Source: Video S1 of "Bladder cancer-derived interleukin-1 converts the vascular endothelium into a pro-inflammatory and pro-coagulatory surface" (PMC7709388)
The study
The authors collect the medium conditioned by human bladder cancer cell lines (supernatant), put it on human umbilical vein endothelial cells (HUVECs), and test how the endothelial layer responds, including in microfluidic channels under flow.

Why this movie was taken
It belongs to the flow experiments. HUVECs grown in a gelatine-coated channel are perfused with whole blood kept from clotting with hirudin; the methods give a shear stress of 6 dyn/cm2 for 15 min. In these experiments the HUVECs were pre-treated with supernatant from T24 bladder cancer cells or a control; the caption does not say which is shown (T24 is likely). Live reflection interference contrast microscopy, greyscale, no fluorescent marker described: brightness comes from interference of reflected light close to the channel floor. Single panel, 61 frames; the printed clock runs from 00:00 to 05:00, probably min:s, so about 5 s per frame. No scale bar.

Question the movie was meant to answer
Do blood cells interact with the endothelial surface under flow, and if so, how, where and when?

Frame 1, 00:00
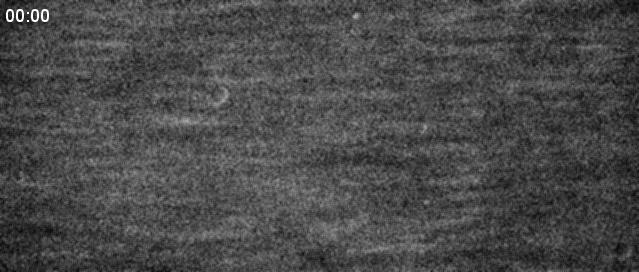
Whole blood is flowing over a monolayer of human umbilical vein endothelial cells, and the system is the boundary between them. Resting endothelium normally keeps blood cells moving: it releases nitric oxide and prostacyclin, and it holds von Willebrand factor (VWF) and P-selectin inside Weibel-Palade bodies. Once activated, for instance by tumour-derived VEGF, endothelium is known to release both. VWF anchored to the surface can be stretched by flow into strings that catch platelets through GPIb, while P-selectin can slow leukocytes. Hirudin blocks thrombin, so any capture here should depend mainly on adhesion rather than on fibrin clotting. The experiment asks whether endothelium probably conditioned by T24 cell factors has become adhesive at a moderate, vein-like shear.

At the start, the surface is largely free of held blood cells. Faint streaks all run along one axis, as expected from red cells passing faster than the exposure can freeze them. Only a thin crescent, perhaps the rim of a cell close to the surface, and a few small bright dots stand out from the stream. The dots could be single platelets, but one frame cannot show whether they are attached or passing. No strings, rows of platelets or aggregates are recognisable, and endothelial borders are not resolved, so the monolayer's integrity cannot be judged.

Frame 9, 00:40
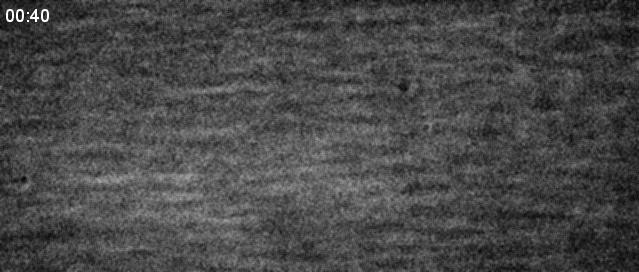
The endothelial surface is now catching individual blood cells. What looks like a single large cell, the one whose rim showed as a crescent, travels downstream far more slowly than the streaking red cells. It covers about five of its own diameters in the first five seconds, then only one or two per step, and by about 00:25 it stops in mid-field and stays put to 00:40 with a compact dark centre. A second large cell appears beside it at 00:20 and is gone five seconds later, so contact does not always hold. Size and slow travel suggest a leukocyte: rolling on selectins through PSGL-1, with integrins then holding ICAM-1, is the known route to such an arrest, though no molecule is visible here.

Platelet-sized bodies also stay on the surface. One just downstream and to the side of the arrested cell keeps its place apart from a slight shift, so one of the earlier bright dots was already attached. The most upstream one creeps downstream by about half its own width, so its hold is yielding or the surface is shifting a little. Both turn dark for a time, which in this contrast may mean closer contact, although a focus shift could do the same. A third dot persists and another fades. Capture remains sparse, without strings or aggregates.

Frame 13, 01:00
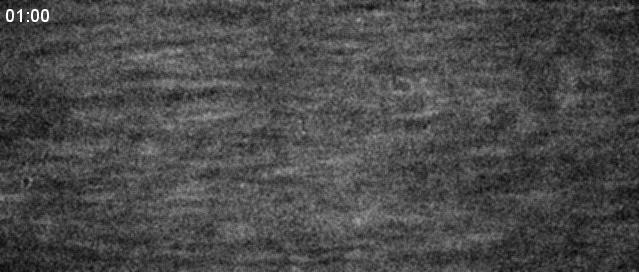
The endothelial surface keeps its grip on the arrested large cell and on a few platelet-sized bodies while the stream continues past. The most upstream platelet-sized body stays near its place, and the small one beside the arrested cell also holds its position from 00:40 to 01:00. A few more faint dots can be made out, but those seen repeatedly lie about where dots already stood at the start, so no new attachment is evident.

The arrested cell changes most: its compact dark spot broadens and greys from 00:50, leaving only a faint outline at the same place by 01:00. Having stopped, the cell may be tilting, flattening or partly loosening its contact under drag; a focus shift or overlying blood is less likely to explain it all, since the most upstream body does not fade as much. Known routes for such a hold are activated leukocyte integrins binding ICAM-1, with selectin tethers as a weaker reserve, but neither is visible. No strings or aggregates have formed.

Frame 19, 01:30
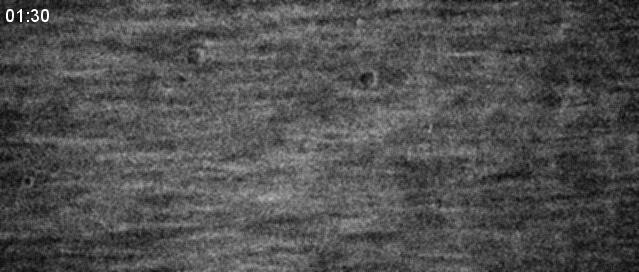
The endothelium is now engaging more large cells, probably leukocytes, by slow rolling contact. A faint round outline upstream of the arrested cell at 01:25 is followed at 01:30 by a clearer, darker-centred one farther downstream on the same line. If this is one cell, it advances a little over two of its own diameters in five seconds, roughly micrometres per second if it is leukocyte-sized. Freely carried cells would be much faster, so brief bonds are probably breaking and reforming, as selectins do in other endothelia. Two separate passing cells remain possible.

Another sharply rimmed cell appears at 01:30 less than two diameters upstream of the arrested cell, whose faint, dark-centred outline recurs over the interval. Known secondary tethering could favour capture there, but one frame cannot show attachment.

The most upstream platelet-sized body and the small one beside the arrested cell both hold their positions, so their bonds withstand the flow. Capture remains sparse, without strings or aggregates.

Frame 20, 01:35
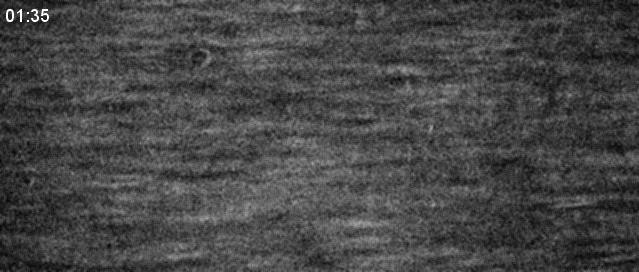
The endothelium now appears to brake the large cell, probably a leukocyte, that arrived upstream at 01:30. It advances only about a third of its diameter in five seconds, whereas the single-cell reading of the previous interval required more than two diameters. This slowing makes adhesive rolling more likely than free passage and repeats the deceleration of the first arrested cell, though one short step cannot establish arrest. In other endothelia, selectin bonds slow leukocytes in this way before activated integrins hold them; neither is visible here. Its rim is now a bright crescent on the downstream side, so its height or tilt over the surface has probably changed.

The sharply rimmed cell near the arrested one has gone, so its contact was brief or it was only passing. Streaks make the arrested cell itself uncertain. The upstream platelet-sized body stays in place but its dark centre weakens, perhaps through looser contact or a focus shift, and the smaller one beside the arrested cell holds.

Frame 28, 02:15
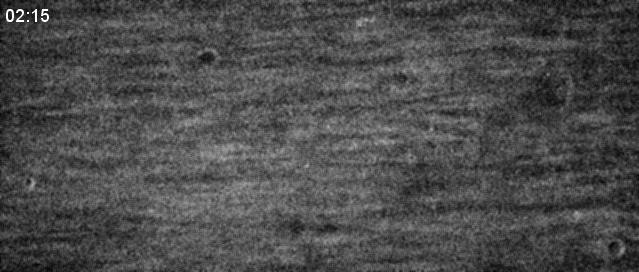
The endothelium has brought the upstream large cell, probably a leukocyte, from slow rolling to firm arrest. The cell creeps only about another third of its diameter by 01:50, then holds its place through 02:15 while the blood streams past, confirming the braking suspected earlier. Its centre also becomes more compact and darker, which in this contrast suggests closer contact with the endothelium. In other endothelia, chemokine signals during rolling activate leukocyte integrins, which bind ICAM-1 and let the cell settle and spread. That is the likely sequence here, but spreading is not evident.

The first arrested cell is still held in mid-field: its dark centre or rim returns at 02:00, 02:10 and 02:15 at the place where it stopped at 00:25, so the earlier fading was a change of contact, focus or overlying blood rather than detachment. A much larger faint rim farther downstream also recurs, but it never moves and was already faintly there before this cell stopped, so it is probably fixed relief of the surface or optics rather than an arrested cell.

The upstream platelet and the smaller one beside the mid-field cell also hold. A sharply ringed cell appears far downstream at 02:15, but its attachment is untested. Capture remains cell by cell, without aggregates or strings.

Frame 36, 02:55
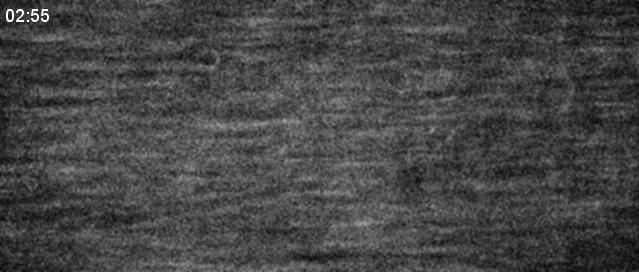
The endothelium is holding what it has caught against continuous flow. The upstream arrested cell does not move between 02:15 and 02:55, so its bonds have resisted drag for about a minute. Its dark centre greys and darkens again with no steady growth of the footprint, so it shows firm adhesion without clear spreading or crawling. Its outline is about as wide as that of the first arrested cell, so both are probably leukocytes of similar size resting on limited contact zones, although size alone does not settle their identity.

The first arrested cell also keeps recurring in mid-field, most clearly from 02:25 to 02:45, which makes more than two minutes of adhesion. At 02:45 a rimmed, dark-centred cell appears about two diameters away, upstream and to the side of it, and is gone by 02:50: a brief contact or a passing cell, not a capture.

The smaller platelet beside the mid-field cell holds. The most upstream platelet fades to a faint outline, perhaps tilting, flattening or loosening its contact. The far downstream ringed cell was gone by 02:20, so its contact was transient at most. A tiny body that recurs between 02:30 and 02:50 lies about where a dot was seen at the start, so it is not a new arrival. No platelets are seen piling onto held cells.

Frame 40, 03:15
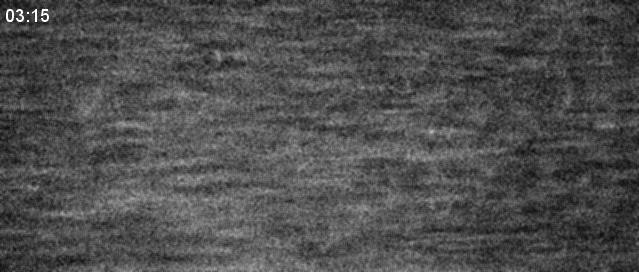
The endothelium keeps its captured cells, but gains no clear new attachment. The upstream cell and the mid-field cell both show dark centres at 03:00, then lose them, leaving faint edges at about the same places through 03:15. Drag may be tilting each cell about its bonds and loosening part of its contact. Because both change together, a small focus shift or masking by the stream is at least as likely, so I would not read this as release. For the mid-field cell, the first to arrest, this means nearly three minutes of adhesion.

The most upstream platelet, faint at 02:55, is again a bright point at 03:00 and recurs to 03:15, slightly farther downstream than at 02:15. That weakens the idea that it was coming loose, and suggests instead a hold that yields very slowly. The smaller platelet beside the mid-field cell also recurs.

A large, faint curved rim appears downstream of the mid-field cell at 03:00 and is gone by 03:05. It may be a passing cell, but uneven surface relief lies close by, so its identity is open. Adhesion remains selective and sparse, without visible strings or aggregates.

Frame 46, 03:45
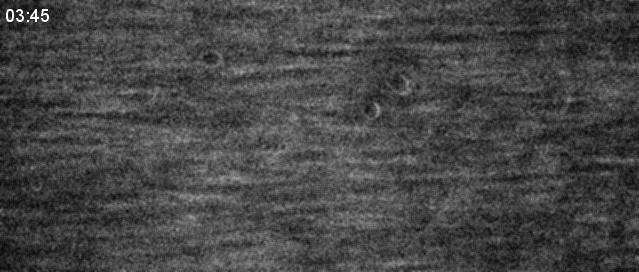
The endothelium now supports the clearest rolling so far. One rounded cell, probably a leukocyte, enters along the lower lane at 03:20 and travels downstream in near-equal steps of eight to nine of its own diameters per five seconds until 03:35, then only about three by 03:40. That is on the order of ten micrometres per second if it is leukocyte-sized, far slower than the streaking red cells. Steady travel suggests bonds forming as fast as they break, as with selectins elsewhere; the slowing suggests stronger contact, but arrest is not shown because the cell is gone from view by 03:45.

The upstream and mid-field cells regain dark centres without moving, so neither had detached. They differ at 03:30, so focus alone cannot explain their changes. A second rimmed cell appears beside the mid-field cell at 03:45, nearly where another was seen briefly at 02:45. It may be slowed there by the surface or by the held cell, though one frame cannot establish attachment. The most upstream platelet stays attached but continues its very slow creep downstream.

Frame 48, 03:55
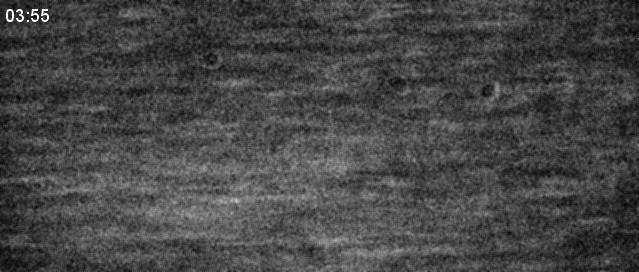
The endothelium keeps its two established cells but does not hold the newcomer beside the mid-field cell. That second rimmed cell is gone by 03:50, so the capture I suggested at 03:45 did not last there; it was rolling, briefly tethered or simply passing.

Another rimmed, dark-centred cell appears farther downstream at 03:55. If it is the same cell, it moved about three of its own diameters per five seconds, within the rolling speeds seen earlier. However, it is not identifiable at 03:50 and would also have shifted sideways, so a separate arrival is equally possible. Its attachment is untested.

The upstream and mid-field cells stay in place, and the upstream one regains a compact dark centre, probably through restored close contact, although changes in focus or the overlying stream could contribute. The most upstream platelet is faint at 03:50 but remains at its place through 03:55, so it has not been released. Brief contacts still outnumber lasting arrests, without visible strings or aggregates.

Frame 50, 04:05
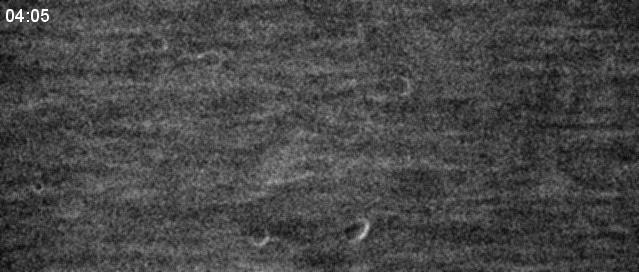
The endothelium now has two large cells, probably leukocytes, in near-wall contact along the lower lane where the clearest roller passed earlier. One rounded cell is there at 04:00, and two crescent-rimmed cells follow at 04:05. If the first became the nearer one, it rolled little more than one of its own diameters in five seconds; if it became the farther, brighter one, it covered about six. Both fit selectin-type rolling, but the pairing is uncertain and neither cell is shown to be arrested.

The dark-centred cell that appeared downstream at 03:55 is gone by 04:00, so it was not held there. The upstream and mid-field cells keep their places but lose their dark centres together, which a focus shift explains as well as looser contact. A small rimmed cell shows just upstream of the upstream cell at 04:05 only, its attachment untested.

The most upstream platelet remains at its place at 04:00 and 04:05 and its dark spot strengthens, so it is still held. A diffuse oblique brightening in mid-field appears only at 04:05 and is no evidence of a VWF string.

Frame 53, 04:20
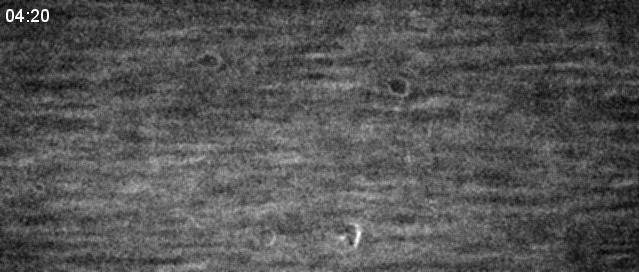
The endothelium has now arrested both large cells, probably leukocytes, in the lower lane. From 04:05 to 04:20 the nearer one drifts by less than its own diameter and the farther one makes no net downstream progress, so neither is rolling as the earlier cell in this lane did. The farther cell also changes form: its oblique downstream crescent straightens and draws back upstream by about a third of its diameter, while a small bright spot appears on its upstream side. Drag alone should not push a rim against the flow, so the cell is probably reshaping or redistributing its contact, as integrin-held leukocytes are known to do, though tilting could look similar. This is not yet crawling.

The upstream and mid-field cells regain dark centres in place, most clearly at 04:15 and 04:20 respectively, which argues against lasting loosening at 04:05. The most upstream platelet also holds. A rimmed cell seen downstream at 04:10 is gone by 04:15. Lasting arrests are accumulating slowly, still singly and without visible strings or aggregates.

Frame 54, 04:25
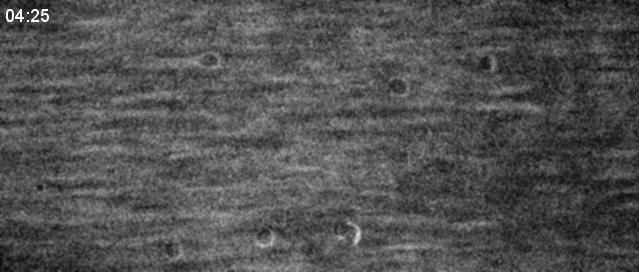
The endothelium keeps both lower-lane cells, probably leukocytes, and more cells come into near-wall contact. The nearer cell now shows an almost complete rounded rim with a darker centre at the same place, so it has probably settled closer or levelled its contact. The farther cell also stays put at its downstream rim, which keeps the withdrawn position it reached at 04:20 and now tilts the opposite way from 04:05. Its dark contact zone, however, reaches almost half a cell length farther upstream. A rear that has drawn in followed by a front that advances against the stream fits active shape change better than passive rocking, although one frame of advance could still be tilting.

Two more rimmed cells appear, one faint and upstream in the lower lane, the other dark-centred and well downstream of the two older arrested cells. Neither can be called adherent from one frame. The upstream and mid-field cells hold their places, and the most upstream platelet persists as a compact dark spot, consistent with renewed close contact or a focus change. Contacts are becoming more numerous but remain single, without visible strings or aggregates.

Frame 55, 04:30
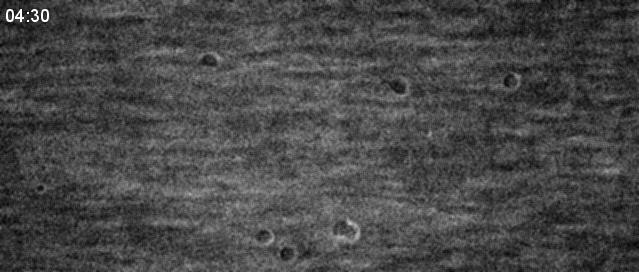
The endothelium keeps its arrested cells, and another cell, probably a leukocyte, comes into close contact in the lower lane. The faint cell seen upstream there at 04:25 is gone, and a dark-centred one now lies just downstream of the nearer held cell, slightly to its side. If they are the same cell, it covered about six of its own diameters in five seconds, within the rolling speeds seen earlier. Held leukocytes can help tether others, but one frame beside a held cell shows neither that nor arrest.

The farther held cell now shows a nearly complete rim around a broad, uneven dark centre. That zone keeps the upstream extension it gained at 04:25, and the downstream rim has not slipped back, so the cell is probably redistributing its contact against the flow. Wider contact might mean early spreading, but the upstream, mid-field and nearer cells also look sharper and darker in place, so a focus shift may contribute to that part.

Far downstream, the rimmed cell of 04:25 is replaced by one farther along and about a diameter sideways, either a slow roller that veered or a new arrival. The most upstream platelet holds. Strings and aggregates remain absent.

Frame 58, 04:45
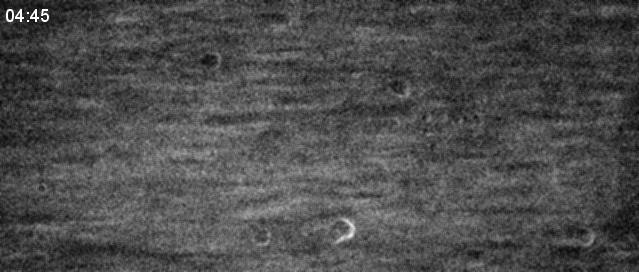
The endothelium supports another rolling cell, probably a leukocyte, but does not arrest it. The dark-centred cell beside the nearer held cell at 04:30 moves four to five of its own diameters by 04:35, when it touches the downstream side of the farther held cell. It then covers about four more by 04:40 and eight to nine by 04:45, if it is the same cell throughout. Its dark centre has largely gone as it speeds up, consistent with fewer bonds and looser contact. Contact with the held cell did not stop it, so the frames give no clear evidence of secondary capture.

The farther lower-lane cell returns to a crescent, so the early spreading I suggested at 04:30 is not supported. Instead it moves: from 04:30 to 04:45 its rim shifts upstream by about a quarter of its length and its dark zone keeps pace, although the roller struck it from behind in the same direction as the flow. Neighbouring held cells do not shift, so drift cannot explain this, and slow crawling against the stream is now the likelier reading.

The nearer lower-lane cell, the upstream and mid-field cells and the most upstream platelet hold, while the far-downstream cell is gone by 04:35. A loose row of tiny dots beyond the mid-field cell appears only at 04:45, too briefly to call platelets on a VWF string.

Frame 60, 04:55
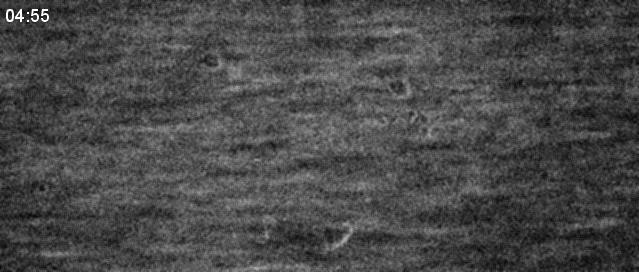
The endothelium may now be holding a few extra platelets for a short time beside the mid-field cell. A tiny paired body there recurs at roughly the same place from 04:45 to 04:55 while the blood streams past, so at least part of the row seen at 04:45 persisted. The bright point next to it is no newcomer: it has recurred at about that place since the start. The rest is unstable: the dots farther downstream are gone by 04:50, and the pair's spacing changes by 04:55. Platelets binding and leaving an anchored VWF strand through GPIb would give such a flow-aligned row, but no strand is visible, and a rough patch of endothelial surface seen intermittently could look similar.

The farther lower-lane cell continues upstream: its dark front and its downstream rim both advance against the flow while the crescent becomes oblique. Rocking on fixed bonds would not carry front and rear the same way, so crawling is the better reading. On ICAM-1-bearing endothelium, arrested T cells (PMC6527389) and neutrophils (PMC10503216) can crawl against flow.

The roller has gone by 04:50, as expected at its last speed. The upstream and mid-field cells and the most upstream platelet hold. The nearer lower-lane cell also stays, but its rim breaks up, probably through masking or tilting.

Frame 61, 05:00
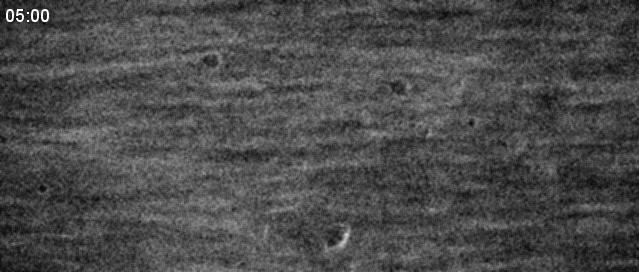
The endothelium ends the movie still holding its established cells, but the possible platelet group does not last intact. The paired tiny body beside the mid-field cell is gone, while the long-standing bright point next to it remains. A compact dark platelet-sized body now lies farther downstream: it may be a platelet that slid from the pair or a new arrival. This weakens the case for a platelet-decorated VWF strand and favours brief, reversible contacts.

The farther lower-lane cell keeps its crescent and dark centre, and its rim now lies about four-fifths of its own length upstream of where it was at 04:05, while the upstream and mid-field cells have not shifted. An arrested cell, probably a leukocyte, has therefore most likely crawled against the flow for nearly a minute. Those two cells and the most upstream platelet darken together in place, so closer contact and a focus shift are both possible. Only a faint edge of the nearer lower-lane cell remains, so its attachment is now uncertain.

Over five minutes, blood cells do interact with this endothelium, through slow rolling, brief contacts, scattered arrests and one probable upstream crawl, probably mostly by leukocytes with a few platelets. No aggregate formed, and without a control the movie cannot attribute this adhesion to tumour factors.

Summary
Blood cells stay in the stream unless endothelial adhesion molecules hold them against drag. Elsewhere, selectins slow leukocytes, activated integrins arrest them and let them crawl, and VWF catches platelets. None of these molecules is visible here.

At 00:00 the endothelium held few bodies. One large cell, probably a leukocyte, slowed, stopped in mid-field by about 00:25, and was still held there at 05:00, although its contact faded and returned. A second cell of similar size braked upstream between 01:30 and 01:50, then held its place to 05:00. Between 03:20 and 03:40 a cell rolled along the lower lane. Two more occupied that lane from about 04:05: the nearer stayed put and was uncertain at 05:00, while the farther moved upstream by about four-fifths of its length by 05:00. Another roller passed them between 04:30 and 04:45 without stopping. Several platelet-sized bodies persisted, and the most upstream one crept slowly downstream. The possible platelet row of 04:45–04:55 did not last. The endothelium thus gained a few arrested cells, without visible aggregates or confirmed VWF strings.

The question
Yes, blood cells interact with this endothelium, but the movie answers only partly. It clearly shows contact and arrest: the mid-field cell holds for more than four and a half minutes and the upstream cell for more than three. It also supports slow rolling (03:20–03:40, 04:30–04:45), brief contacts, such as the cells beside the mid-field cell at 02:45 and 03:45, and probable crawling against flow (04:05–05:00). Interactions occur singly at scattered places, from the first half-minute onward, with the lower lane busiest after 03:20; so few cells cannot show whether that lane is special. The molecular "how" remains unseen, cell identities are inferred from form and relative size, and without a control the movie cannot show that T24 factors caused the adhesion.

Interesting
1. The farther lower-lane cell shifts upstream, front and rear together, while other held cells stay fixed. Drag cannot do this, so the cell probably crawls. Elsewhere, T cells use LFA-1 on ICAM-1 to move upstream on activated HUVECs (PMC6527389), and neutrophils need endothelial ICAM-2 to do so (PMC10503216). Confidence in the movement is high, in its mechanism low. Label leukocyte subsets, then block LFA-1, ICAM-1 or ICAM-2.

2. Held cells repeatedly lose and regain dark centres without leaving. Contacts may rock or loosen under drag. Confidence is moderate, because focus and overlying blood contribute. Dual-wavelength interference imaging with a membrane dye and focus lock would test this.

3. Some tiny bodies recur near the same positions from 00:00 to the end, while the most upstream one creeps about two of its own widths downstream, part of it perhaps field drift. The creeper behaves like a weakly held platelet; the others may be platelets or fixed surface features. A large, fixed rim far downstream is probably surface or optical relief, not a cell. Confidence in persistence is moderate, in identity low. Image before perfusion, label CD42b and VWF, and add ADAMTS13.

